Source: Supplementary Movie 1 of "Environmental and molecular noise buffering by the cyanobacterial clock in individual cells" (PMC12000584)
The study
The authors grow the cyanobacterium Synechococcus elongatus PCC 7942 in a microfluidic device adapted from the bacterial 'mother machine', and follow a circadian clock reporter in single cells under controlled light, in wild type and in clock mutants.

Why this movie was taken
It is an example data set for wild-type cells in constant light. Green is eYFP made from the kaiBC clock promoter and carrying a degradation tag (half-life about 4 h), so it reports recent promoter activity; grey is phase contrast. The label in the frames reads pkaiBC:eYFP:pLVA; the paper calls the reporter pkaiBC:eYFP-fsLVA. Single panel: a row of narrow growth channels holding single lines of cells, connected at the top to the feeding channel that supplies medium. Cells had 12 h of darkness in the chip, then constant medium light (20 µmol m−2 s−1) at 30 °C. One frame every 45 min, 0 to 142.5 h by the printed clock. No scale bar.

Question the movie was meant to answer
How does reporter level in individual cells behave over several days in constant light, and how do cells within and between channels compare?

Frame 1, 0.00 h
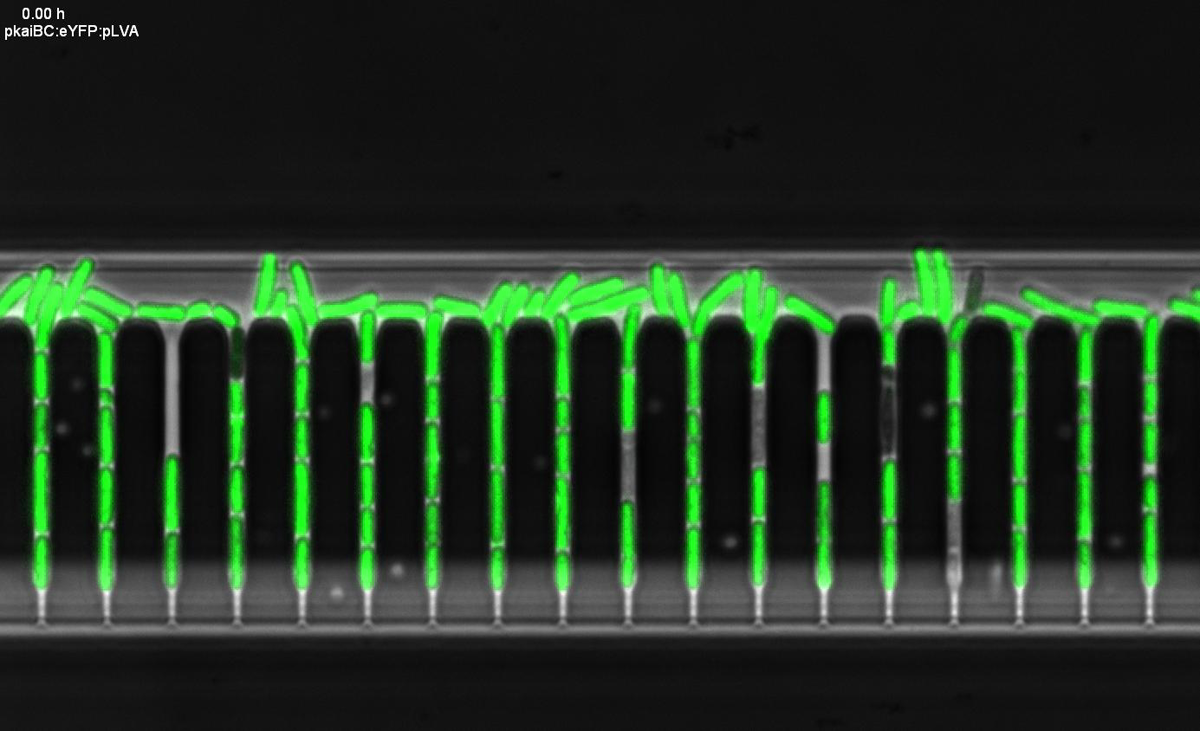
Each rod is a Synechococcus elongatus cell carrying its own circadian clock. KaiA promotes KaiC autophosphorylation and KaiB later opposes it, so KaiC cycles through phosphorylation states in about a day. From other work, SasA and CikA pass this phase to the transcription factor RpaA, which drives kaiBC expression toward a peak near subjective dusk. Because the tagged eYFP decays within hours and is diluted by growth, its level should follow recent promoter activity. Constant light removes external timing cues after the dark period, so the movie can test whether each cell keeps its own rhythm and whether relatives in one channel, or strangers in separate channels, stay in phase.

At the start, nearly every cell is strongly reporter-positive, in the single-file lines and among those crowded at the channel mouths, so the population looks broadly alike, though the display saturates in places and hides differences. High signal after 12 h of darkness is probably eYFP left from the previous dusk: in the study's light-dark recording of the same strain, cells barely grow in the dark and end a 12 h night with about the eYFP they had at dusk, so both dilution and proteolysis must nearly stop. Early promoter activity is less likely, since kaiBC transcription is repressed in darkness (PMC4494158). A few cells lack signal and may be dead or non-expressing, and some channels have unfilled gaps. One frame cannot show rhythm or growth.

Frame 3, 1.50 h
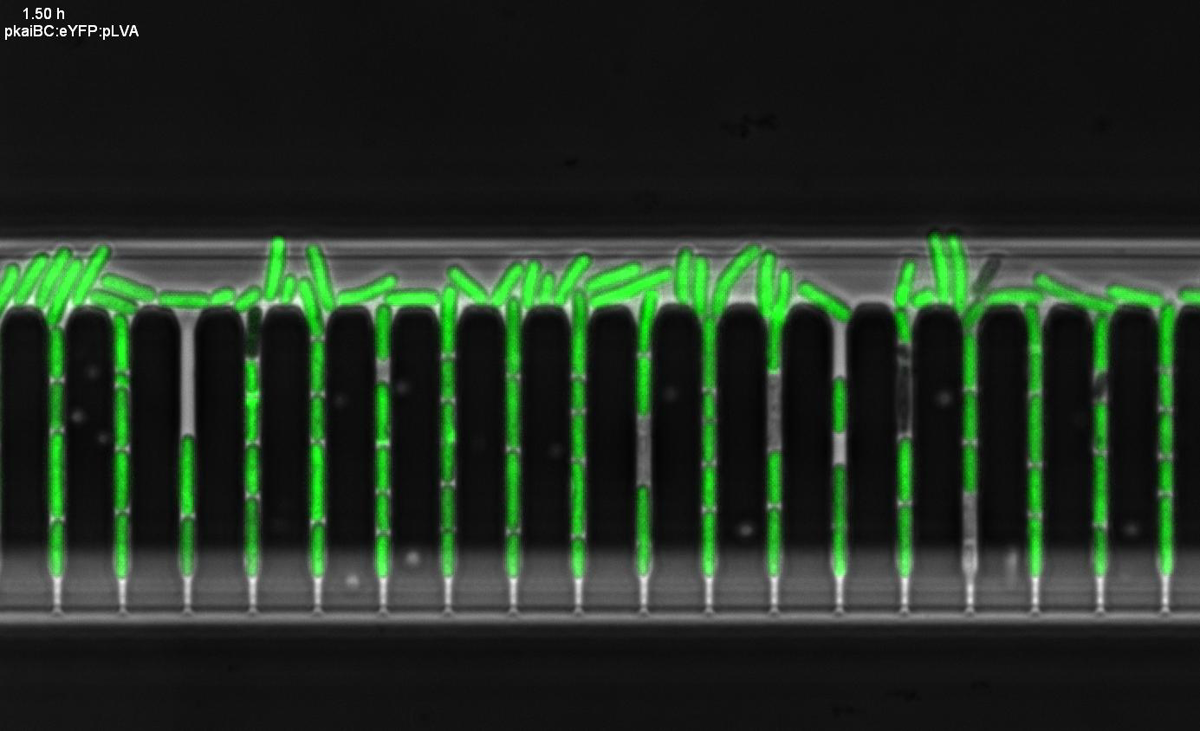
Across the population, the cells are now losing eYFP faster than the kaiBC promoter replaces it. Cells in almost every channel dim together by 1.50 h, while those at the mouths stay brighter, though display saturation may hide their decline. A 4 h half-life alone would remove about a quarter of the protein in this time, so a modest fall fits low promoter activity near subjective dawn, with proteolysis resuming in light. That favours eYFP carried over from dusk over a fresh burst of expression, although photobleaching could contribute. The shared decline suggests that darkness left the cells in similar phases, but no cycle is visible yet.

Growth is slight: a few gaps within the lines narrow, probably as neighbouring cells elongate. One cell in the upper part of a channel lost its signal by 0.75 h and stays dark beside positive neighbours. This is too abrupt for tagged decay, so it probably died and leaked its contents.

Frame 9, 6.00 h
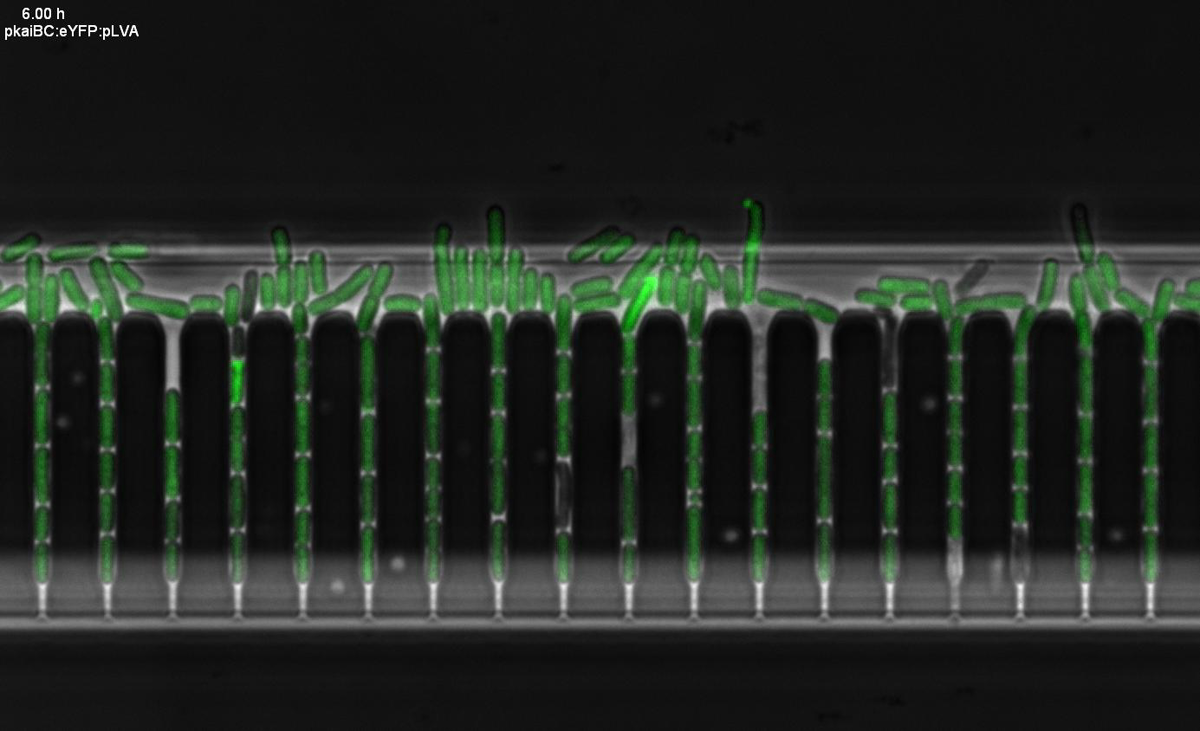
The population has gone through a shared trough-ward fall: by 6.00 h, cells in every channel and at the mouths, where the decline had been hard to see, have lost most of their eYFP. One gapped line shows growth directly: it lengthens by almost 40%, its upper cell divides and its lower cell is constricting. Proteolysis would leave about 46% of the protein over 4.5 h, and this dilution would lower its concentration to about a third. The lines fall to about a third of their 1.50 h level, so kaiBC promoter activity is probably low for most of this early subjective day. The fractional loss eases toward 6.00 h while plenty of eYFP remains, which suggests that synthesis is beginning to offset it. Unconnected channels fade together, consistent with clocks aligned by the preceding darkness, though no rise yet shows a rhythm.

A few cells break the pattern. One near a channel top and one at a mouth stay bright; these are probably stalled, neither degrading nor diluting eYFP, rather than out of phase. Several others lose signal abruptly and stay dark, suggesting lysis, while living neighbours keep growing. One of these sits at the closed base of its line and is lost by 3 h.

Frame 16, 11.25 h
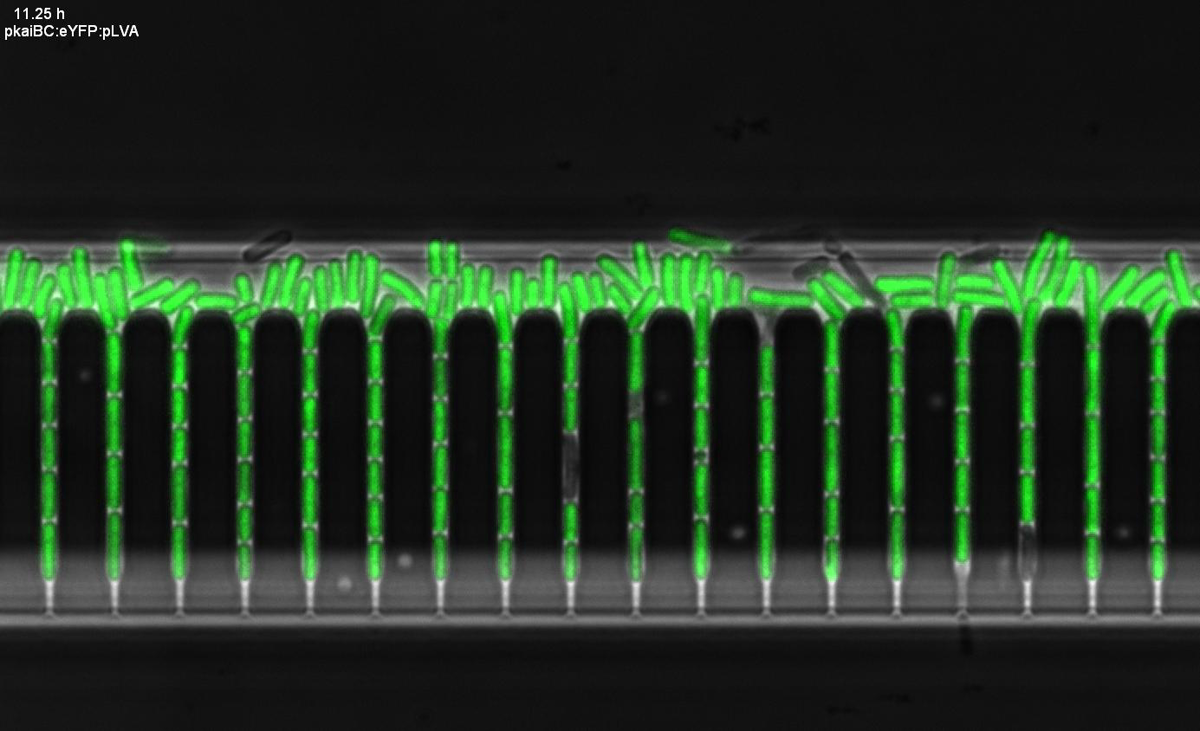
The kaiBC promoter has switched back on across the population, and eYFP synthesis now outpaces both proteolysis and dilution. Cells stay near their trough until about 7.5 h, are clearly brighter by 9.00 h and keep climbing to 11.25 h. This happens in every channel and at the mouths, where cells look brightest, though display saturation may exaggerate or hide differences. Light and medium are constant, so the timing fits an internal programme: probably KaiC phosphorylation rising through subjective day and, via SasA, activating RpaA toward dusk. Separate lines rise within a few frames of each other, strengthening the case for shared phase set by the dark period. A delayed response to light onset could still produce one rise, so a second cycle is needed.

Growth continues: lines with empty upper ends extend to their mouths, and one pushes out a dead cell. Dead cells trapped within or at the base of other lines remain dark while their neighbours brighten, so the rise depends on living cells.

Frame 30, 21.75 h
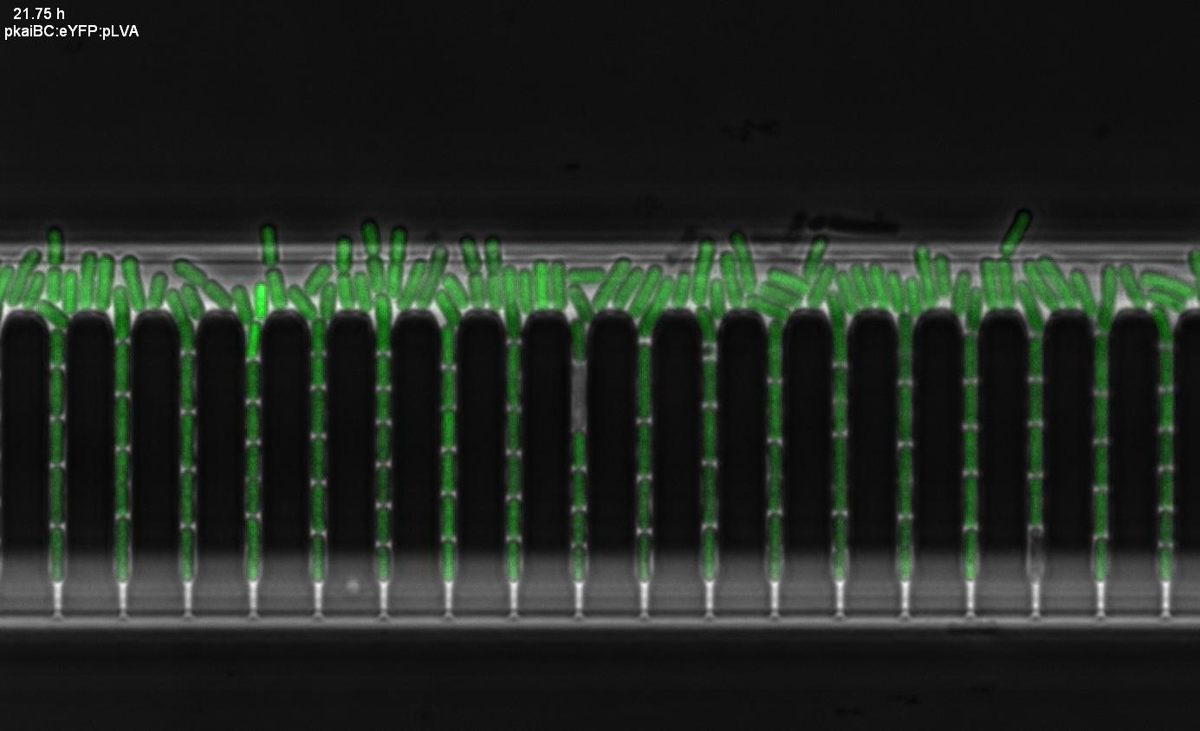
The cells have passed their reporter peak and are clearing eYFP again, although light and medium have not changed. Levels climb to about 15 h, stay high at 16.50 h, then fall clearly by 18.00 h and are low by 21.75 h, in every channel and at the mouths. Falling RpaA-driven kaiBC transcription probably lets proteolysis and dilution win, likely as KaiB sequesters KaiA and KaiC dephosphorylates. A reporter peak near 15 h fits promoter activity peaking earlier, around subjective dusk, because eYFP must accumulate and mature. Display saturation blurs the exact peak. This looks like one cycle, but a damped light response is excluded only by a second rise.

One cell near a channel top stays bright while its line-mates fade. By 21.75 h it appears as two bright cells, probably sisters, so it is not simply stalled. Delayed phase or weak proteolysis could explain it. Elsewhere, growing cells push a dead cell toward the mouth.

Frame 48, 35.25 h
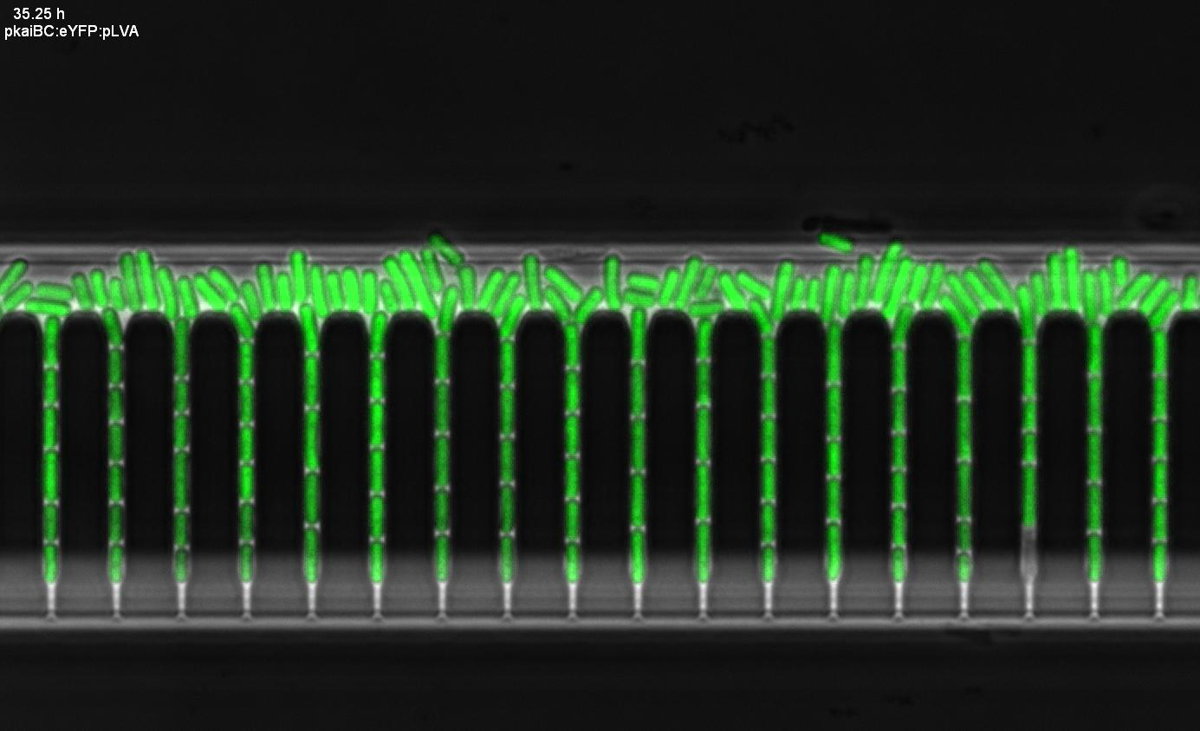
The kaiBC promoter has switched on for a second time with no change in light or medium, which a single response to light onset cannot easily explain; this supports a self-sustained clock. Cells keep clearing eYFP to a trough near 28.5 h, brighten slightly in some lines by 30.75 h, and climb steeply through 33 h to 35.25 h. Lines pass half height about 24.5 h after the first rise did. KaiC is probably rephosphorylating and restoring RpaA drive.

This trough is about four times deeper than the first. The first fall began from eYFP held through the dark and had only about 6 h before synthesis resumed, whereas this one ran for about 14 h of free-running subjective night and dawn.

Phase or amplitude now differs visibly between lines: one is already ahead at 30.75 h, and it and a neighbour outshine others at 33 h, while cells within a line stay broadly similar. Relatives probably inherit their mother's Kai proteins and so her phase, but expression strength could also differ. The two bright sisters near a channel top are pushed out through the mouth by about 24 h and carried away by 26.25 h, still brighter than the cells around them.

Growing cells expel one dead cell, while another stays dark at its channel's base beneath brightening line-mates.

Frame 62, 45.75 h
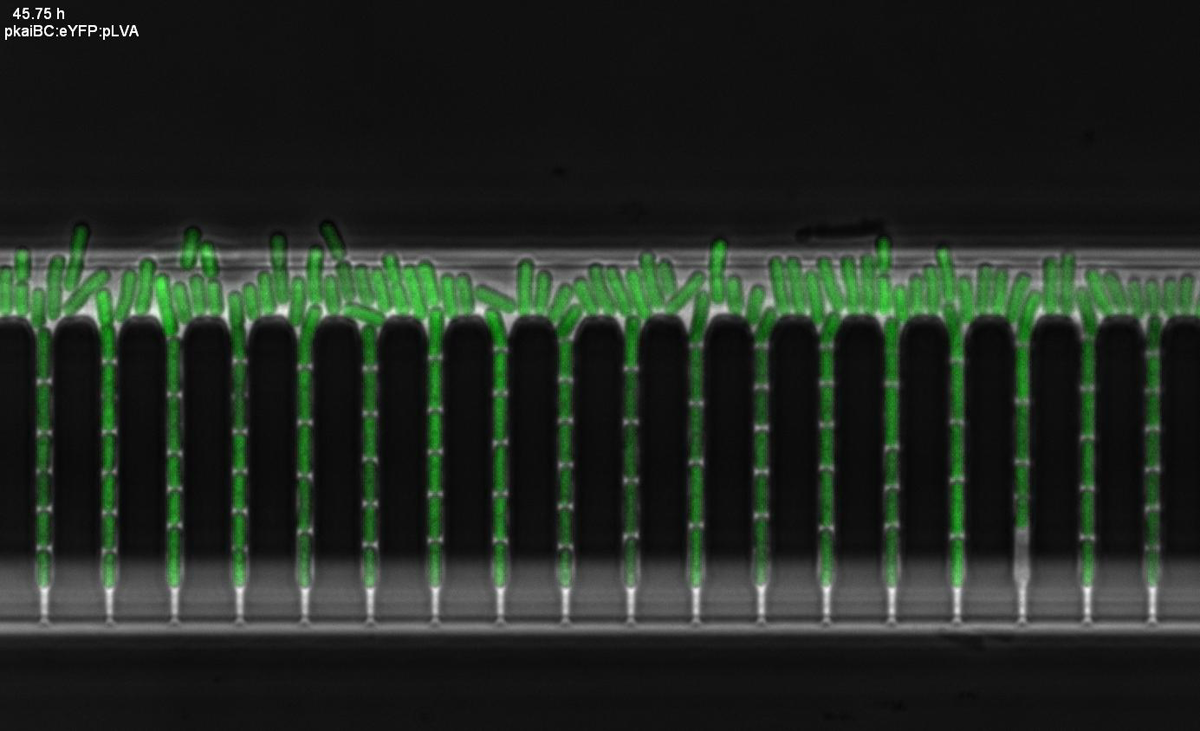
The cells complete a second reporter peak and start clearing eYFP again under constant light, so the cycle has now repeated in both its rise and its fall. Levels are high at 39 to 40.5 h, begin to drop by 42 h, and fall steeply to 45.75 h in every line and at the mouths. That is about 24 h after the first peak, with no obvious damping, although saturation could hide a modest change in amplitude. RpaA drive has probably weakened again as KaiB sequesters KaiA and KaiC dephosphorylates.

The fall helps explain the earlier differences between lines. Several lines that were dim at 35.25 h are among the brightest at 45.75 h, while some early-bright lines are now dimmer. Late rise with late fall favours a phase lag over weaker expression; between the earliest and latest lines it is nearly 3 h. Line-mates mostly stay alike, as expected if daughters inherit their mother's clock state. The dead cell at one channel's base stays dark throughout.

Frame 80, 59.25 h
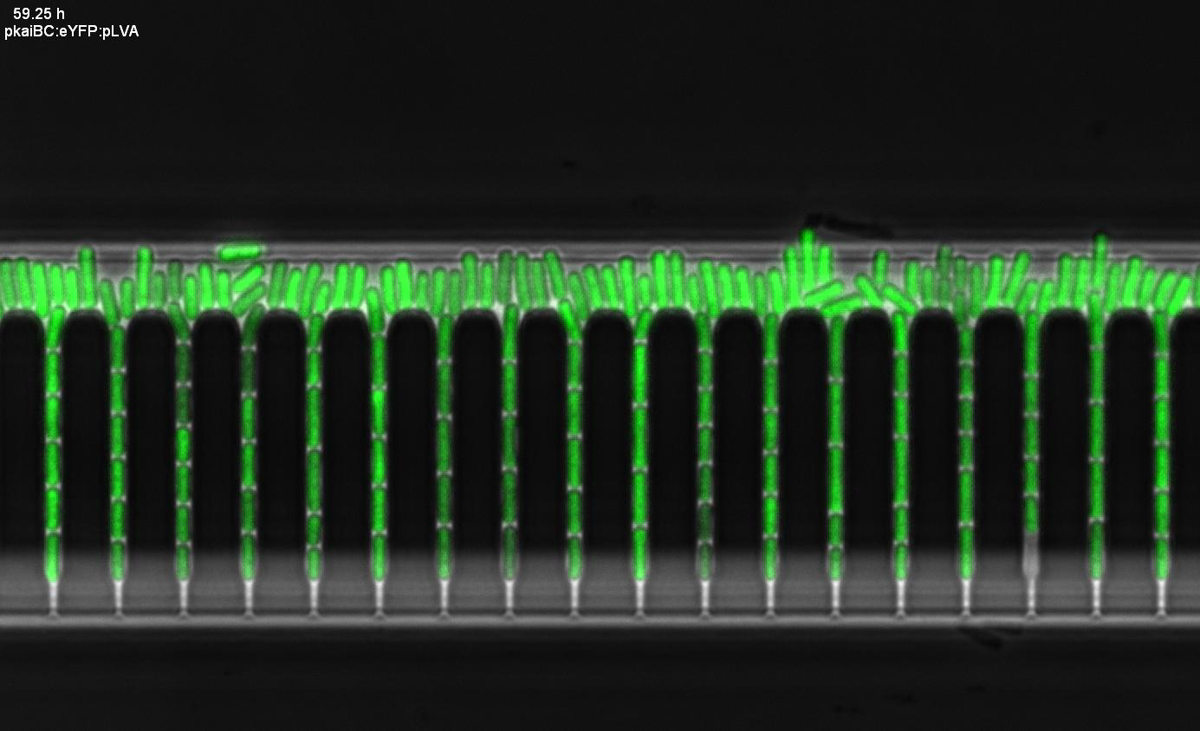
The clocks have started a third round of kaiBC expression, after eYFP fell to a trough around 52 to 55 h. A few lines brighten by 54.75 h, many climb by 57 h, and most are strong by 59.25 h. Both trough and onset come 24 to 25 h after the previous ones, so constant light sustains the rhythm without obvious damping.

Phase order carries across cycles. Several lines that were already dim at 45.75 h, having cleared eYFP early, are among the first to brighten now, whereas several lines that stayed bright then are still dim. Weaker expression alone would not link early fall to early rise; an inherited phase offset would, with daughters receiving their mother's Kai proteins. The slowest lines trail the earliest by about 3 h, little more than at the previous fall.

Line-mates mostly rise together, but in two neighbouring late lines the upper cells form a dim block that lags the cells below by an hour or more, with a sharp step between adjacent cells. These blocks are probably sister lineages whose clocks have separated by more than their line-mates' have, and contact across the boundary has not evened them out. The dead basal cell remains dark.

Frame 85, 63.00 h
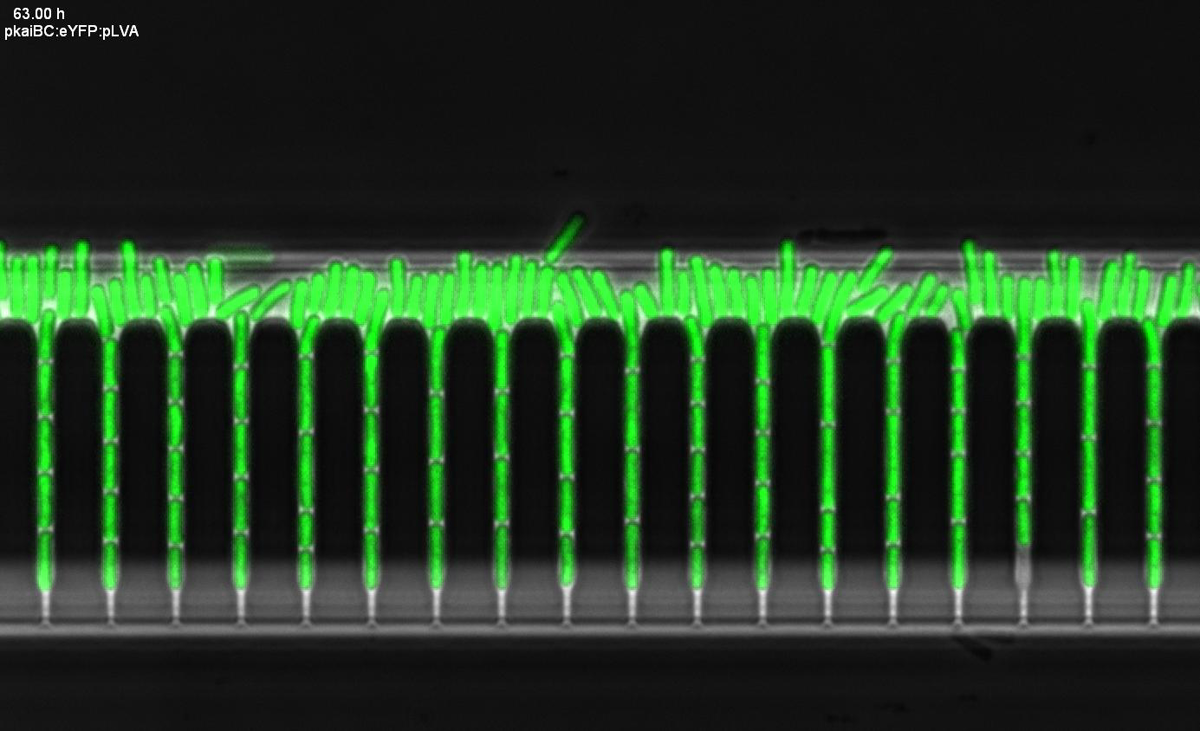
The kaiBC promoter is now driving reporter in essentially every living cell, and the late lines have caught up. Lines and mouth cells that were dim at 59.25 h are still behind at 60 h, brighten clearly by 61.5 h and nearly match their neighbours by 63 h. The dim upper cells within two of those lines also fill in, so their promoters were delayed rather than permanently weak. This catch-up fits the roughly 3 h lag estimated earlier.

It need not mean the clocks have resynchronised. Near a peak, eYFP changes slowly, so small phase offsets produce little difference in level, and display saturation flattens what remains. If the offsets persist, they should reappear as cells clear eYFP. High levels at 63 h, about 24 h after the second high plateau, again show no obvious damping.

Cells pushed beyond the mouths are carried off into the feeding channel. The dead basal cell remains dark.

